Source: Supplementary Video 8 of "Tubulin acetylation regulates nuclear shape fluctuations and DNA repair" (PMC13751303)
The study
The authors damage the DNA of cultured human cells with drugs or ionizing radiation and ask how microtubules and their chemical modification relate to the mechanics of the nucleus and to the repair of DNA double-strand breaks.

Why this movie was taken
To view the nucleus and the centrosome, the main microtubule organizing centre, together in a living cell with DNA damage. It shows a single RPE-1 cell (human retinal epithelial, non-transformed) after 24 h of 2 µM cisplatin. Cyan is DNA (Hoechst); green is the centriole marker centrin1–GFP. The dashed white line is the nucleus outline in the first frame, kept as a fixed reference. Spinning-disk z-stacks were taken every 30 s for 10 min (21 frames). For analysis, stacks were projected and registered to correct whole-cell movement; whether this exact clip was processed the same way is not stated. No clock or scale bar is visible in the frames seen.

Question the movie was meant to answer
Does the outline of the nucleus change over 10 min, and if so, is there any relation to where the centrosome is?

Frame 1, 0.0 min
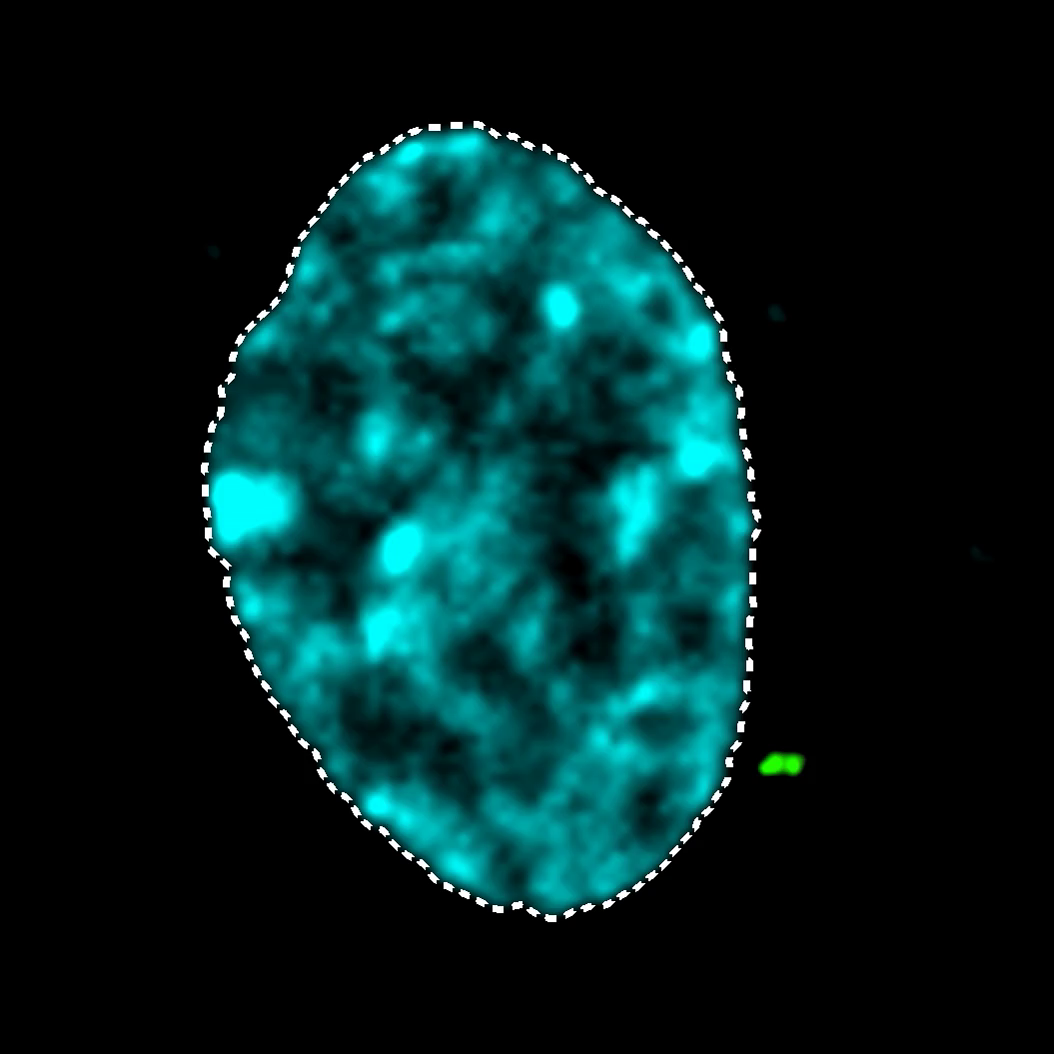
The nucleus of this RPE-1 cell is a mechanical body: chromatin and the lamin meshwork under its envelope resist deformation, while cytoskeletal forces act from outside. In interphase cells generally, the centrosome anchors many microtubules close to the nucleus, and these can push on the envelope or, through dynein, kinesin and LINC complexes, pull on it. LINC complexes also pass force to the lamina and chromatin. Cisplatin crosslinks DNA, and replication forks that meet the crosslinks can collapse into double-strand breaks, so after 24 h this nucleus probably carries damage. The movie asks whether its envelope yields locally over minutes, and whether it does so near the centrosome.

At this moment the nucleus is in interphase and intact, a broad oval with uncondensed chromatin. Hoechst marks compact, probably heterochromatic clumps, several at the periphery, around DNA-poor areas that may include nucleoli. The centrin1–GFP centrioles lie as a close pair just outside one flank near a nuclear end, so the centrosome has not separated. The envelope facing them is smoothly convex; its only shallow concavity lies on the opposite side, toward the other end. Microtubules, lamins and breaks are unlabelled, so forces must be inferred from departures from this starting outline.

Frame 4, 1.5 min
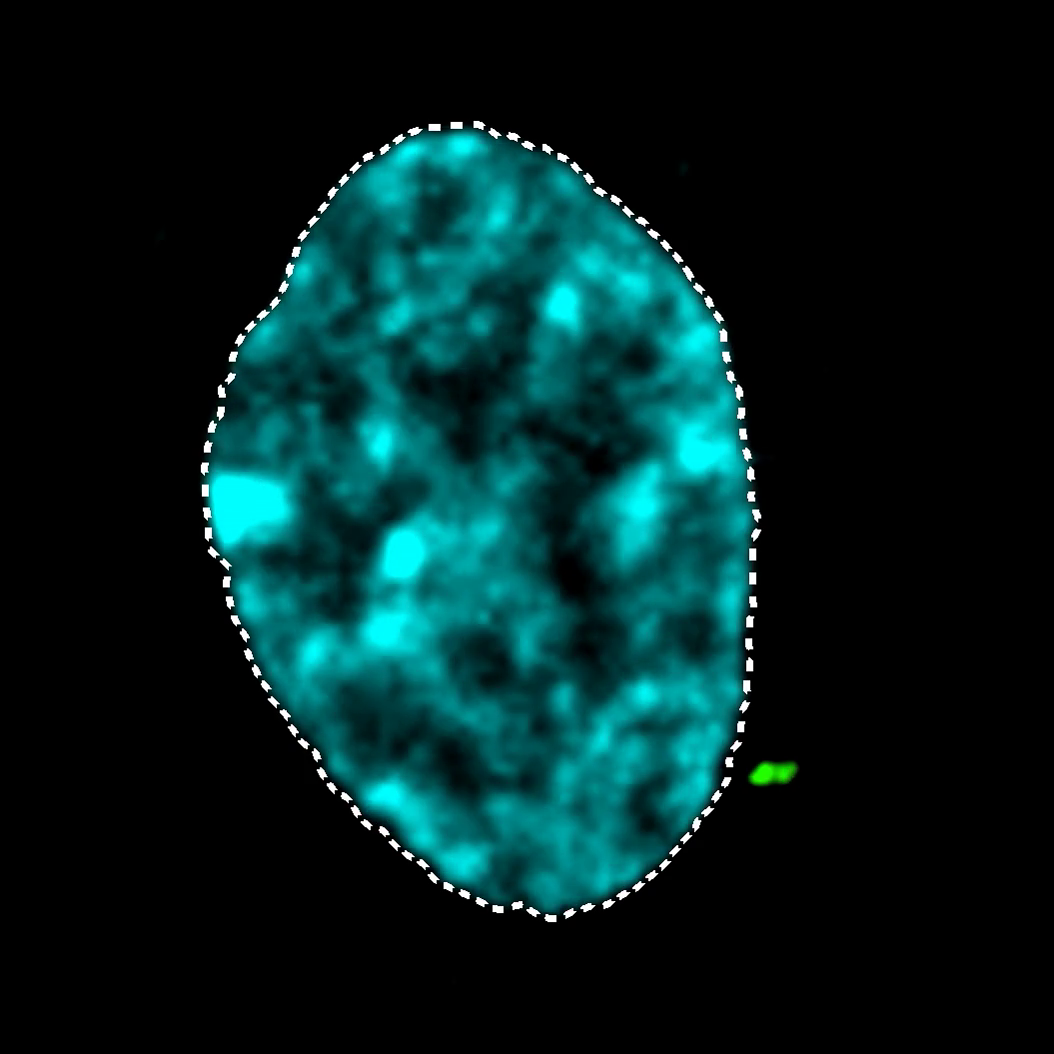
The nucleus holds its shape over these 90 s: the Hoechst-stained edge still follows the starting outline almost all the way round, including the old concavity. Beside the centrosome the chromatin may sit slightly further inside the outline, but by too little to call an indentation. Any microtubule forces here are so far balanced by the resistance of lamina and chromatin, or too weak or brief to leave a visible dent.

The centrosome is more mobile. It wavers at first, then ends slightly closer to the envelope and toward the near nuclear end. The two centrin1–GFP signals blur into one body midway and resolve again, so the pair probably tilts or rotates while staying together. Changing microtubule pushing and dynein pulling could do this, though residual cell movement could contribute to so small a shift.

Inside, the large compact clumps keep their places while finer chromatin texture shifts, as expected of locally fluctuating chromatin constrained over longer distances.

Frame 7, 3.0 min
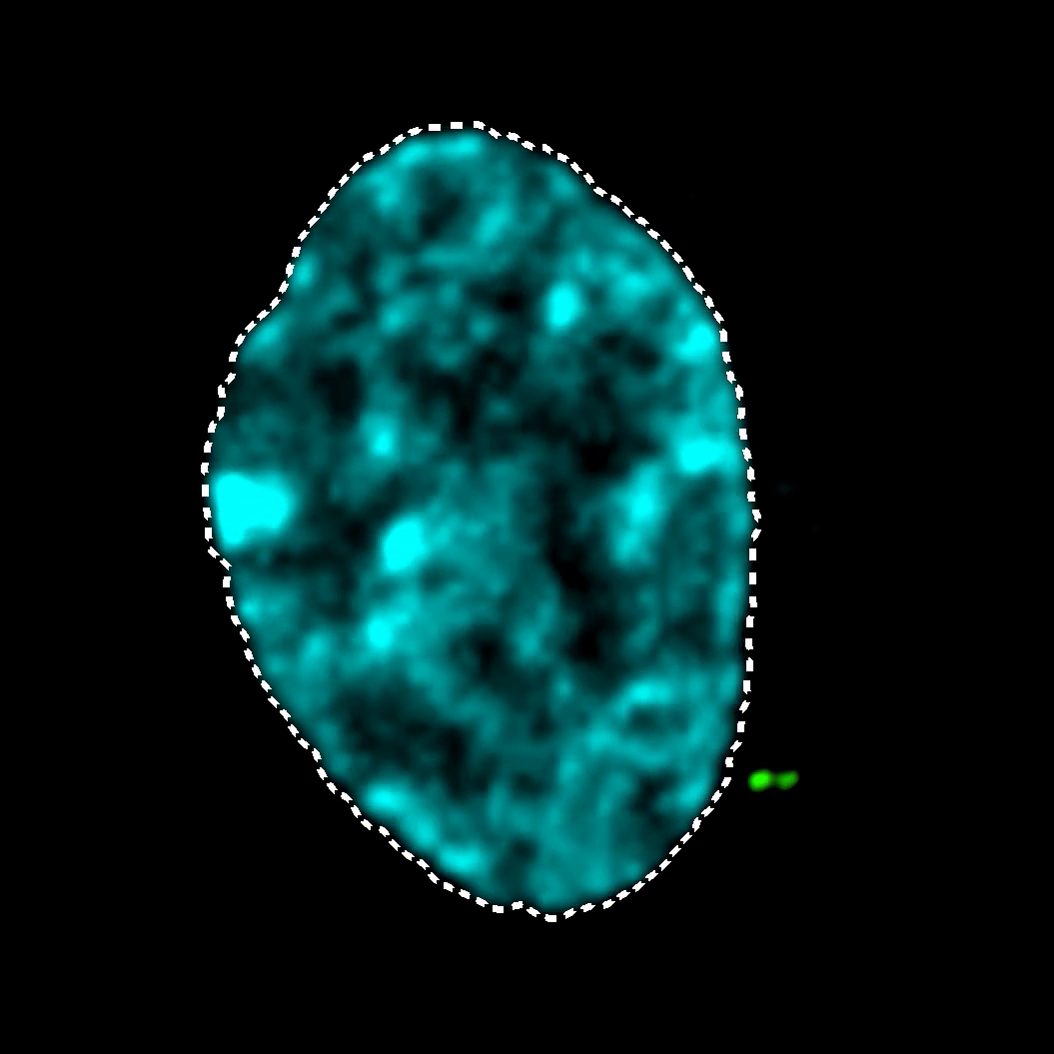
The nucleus still resists whatever forces act on it: its envelope keeps the starting shape, including the old concavity, and no definite dent forms. Next to the centrosome, and just along the flank from it, the Hoechst-stained edge may sit a little further inside the outline than 90 s ago. The shift is close to the blur of that edge, so it could be early yielding of the lamina and peripheral chromatin or only a change in local chromatin density.

The centrosome creeps a little further toward the near nuclear end without moving in against the envelope. Its two centrin1–GFP signals merge briefly, then resolve more clearly than before, one brighter than the other. The centriole pair is therefore probably still tilting or flexing, as changing pushes and pulls on its microtubules could cause, rather than separating. Large chromatin clumps stay anchored while the finer texture beside the centrosome rearranges, with no clear inward displacement.

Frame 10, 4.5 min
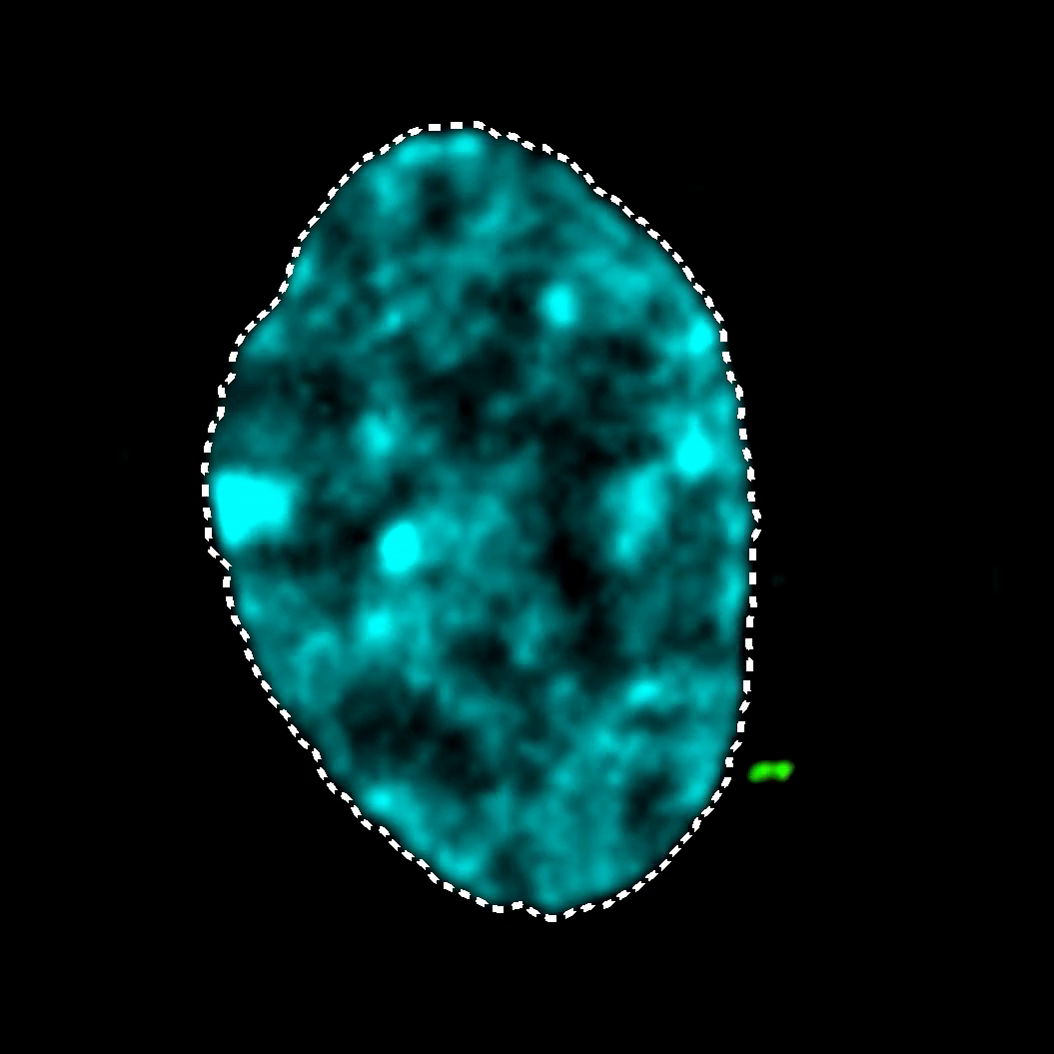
The nucleus again holds its shape, and the possible yielding beside the centrosome has not progressed. The Hoechst-stained edge there now lies slightly closer to the starting outline than at 3.0 min. The earlier inset was therefore more likely a passing fluctuation in peripheral chromatin density, or a tiny elastic flicker of the envelope, than the start of a lasting dent.

The centrosome reverses its creep. It stays almost still for a minute, then shifts back along the flank, away from the near nuclear end, in the last 30 s, with little change in its distance from the envelope. Its centrin1–GFP signals fuse, then resolve slightly closer together and equally bright, which fits continued tilting. Such back-and-forth motion suggests fluctuating, nearly balanced microtubule forces rather than a steady push on the nucleus, though residual cell movement could contribute.

The large chromatin clumps stay anchored, while a DNA-poor gap just inside the nearby envelope becomes more distinct, a local rearrangement without visible deformation.

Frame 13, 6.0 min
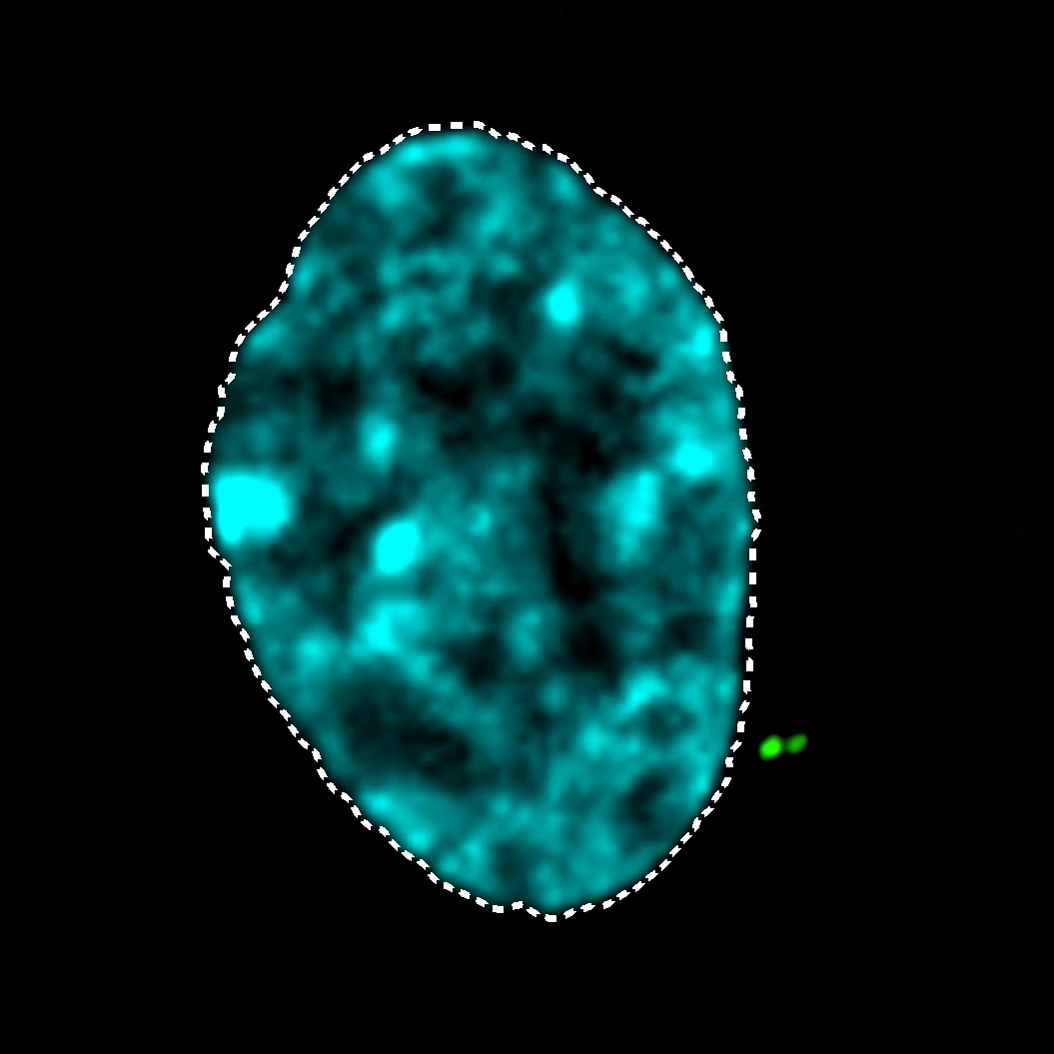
The centrosome keeps moving relative to a nucleus that still does not yield. It continues the reversal begun just before 4.5 min, sliding along the flank away from the near nuclear end, slowly at first and mostly after 5.0 min, by about 3% of the nuclear length in all. Its gap to the chromatin widens slightly at 5.0–5.5 min but is back to about its 4.5 min value by 6.0 min, so it runs along the nucleus rather than leaving it. The nucleus stays on its starting outline and its large chromatin clumps stay in place, so residual whole-cell movement, which I allowed for earlier, is a weaker explanation. A shifting balance of microtubule pushing and dynein pulling is more likely, though neither is labelled.

The two centrin1–GFP signals partly merge, resolve with their axis tilted the opposite way, then swing back and end slightly further apart, with the one nearer the nucleus brighter. The pair is probably flexing or turning in a loose tether, with no sign of lasting separation.

The Hoechst-stained edge facing the centrosome does not dent as it slides past, so any microtubule link between them is compliant or its force too small to deform the envelope visibly.

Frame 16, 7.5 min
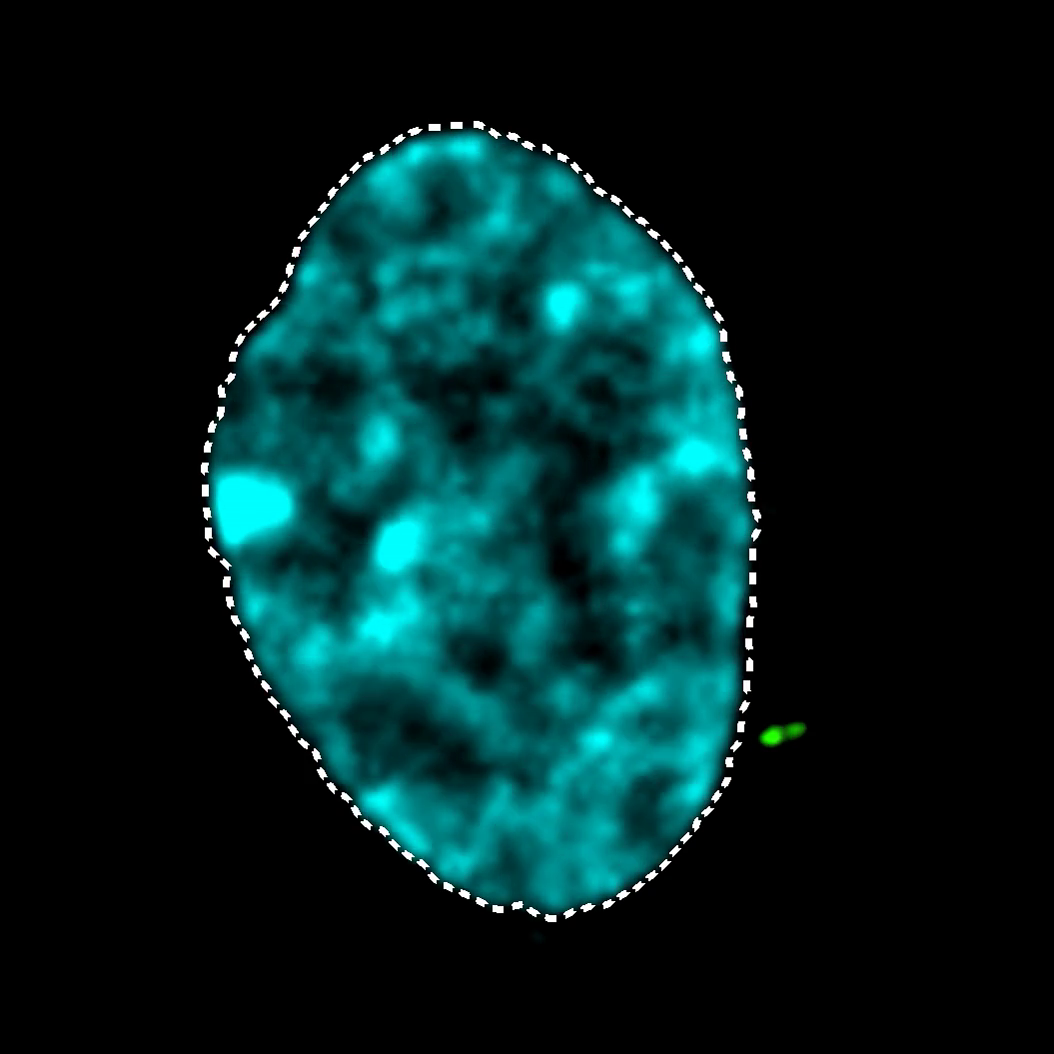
The centrosome still wanders along a nucleus that nearly keeps its shape, but now in hops rather than a steady slide. It jumps further from the near nuclear end and slightly outward by 6.5 min, gives back about half of that by 7.0 min, then advances again. The net gain along the flank is small and leaves its gap to the chromatin unchanged. Microtubule pushes and dynein pulls that nearly cancel and change within tens of seconds would fit.

The two centrin1–GFP signals stay paired, tilt a little more steeply and end partly overlapping, so the slight widening at 6.0 min was not the start of separation.

The nucleus flickers slightly on this side. Around 7.0 min the Hoechst-stained edge beside the centrosome, and along the flank just ahead of it, sits inside the starting outline by roughly 1% of the nuclear width, then partly recovers by 7.5 min. Like the inset at 3.0 min, this could be a small elastic give of the lamina and peripheral chromatin or a change in local chromatin density, and it leaves no lasting dent. Compact clumps hold their places, while a small DNA-poor pocket just inside this flank partly fills in, probably ordinary chromatin fluctuation.

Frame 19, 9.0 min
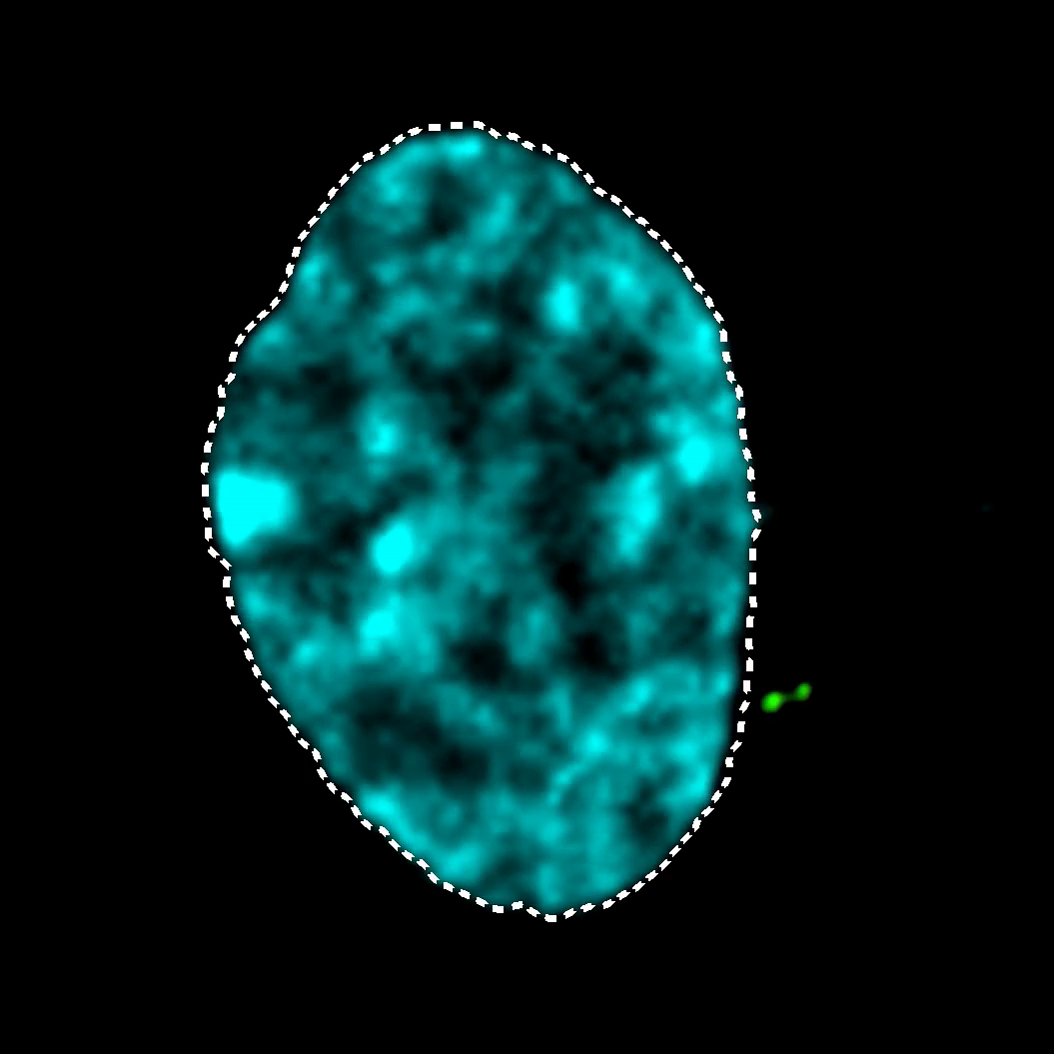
The nucleus now appears to yield slightly on the flank facing the centrosome and just ahead of it. At 8.0 min the Hoechst-stained edge is most inset ahead of the centrosome, toward the middle of the nucleus, where the chromatin under the envelope is thin. At 8.5 and 9.0 min a shallow flattening, at most about 2% of the nuclear width, also covers the stretch beside the centrosome. The rest of the nucleus, including its large compact clumps, stays in place, so global shrinkage or drift is unlikely. Loss of peripheral chromatin density could still mimic it, because the envelope itself is unlabelled.

The centrosome makes its largest hop yet away from the near nuclear end, about 3% of the nuclear length, between 8.0 and 8.5 min, then pauses. It slides toward a wider part of the nucleus, yet its gap to the chromatin hardly narrows, because that edge recedes. Pushing by its microtubules could produce this inset, but the first inset lies ahead of the centrosome before the hop. Either microtubules already reach that far, or this stretch is yielding for another reason.

The two centrin1–GFP signals spread, joined by a faint bridge, suggesting that the centriole pair stretches or turns within its tether. My view that any forces leave no visible dent now needs softening.

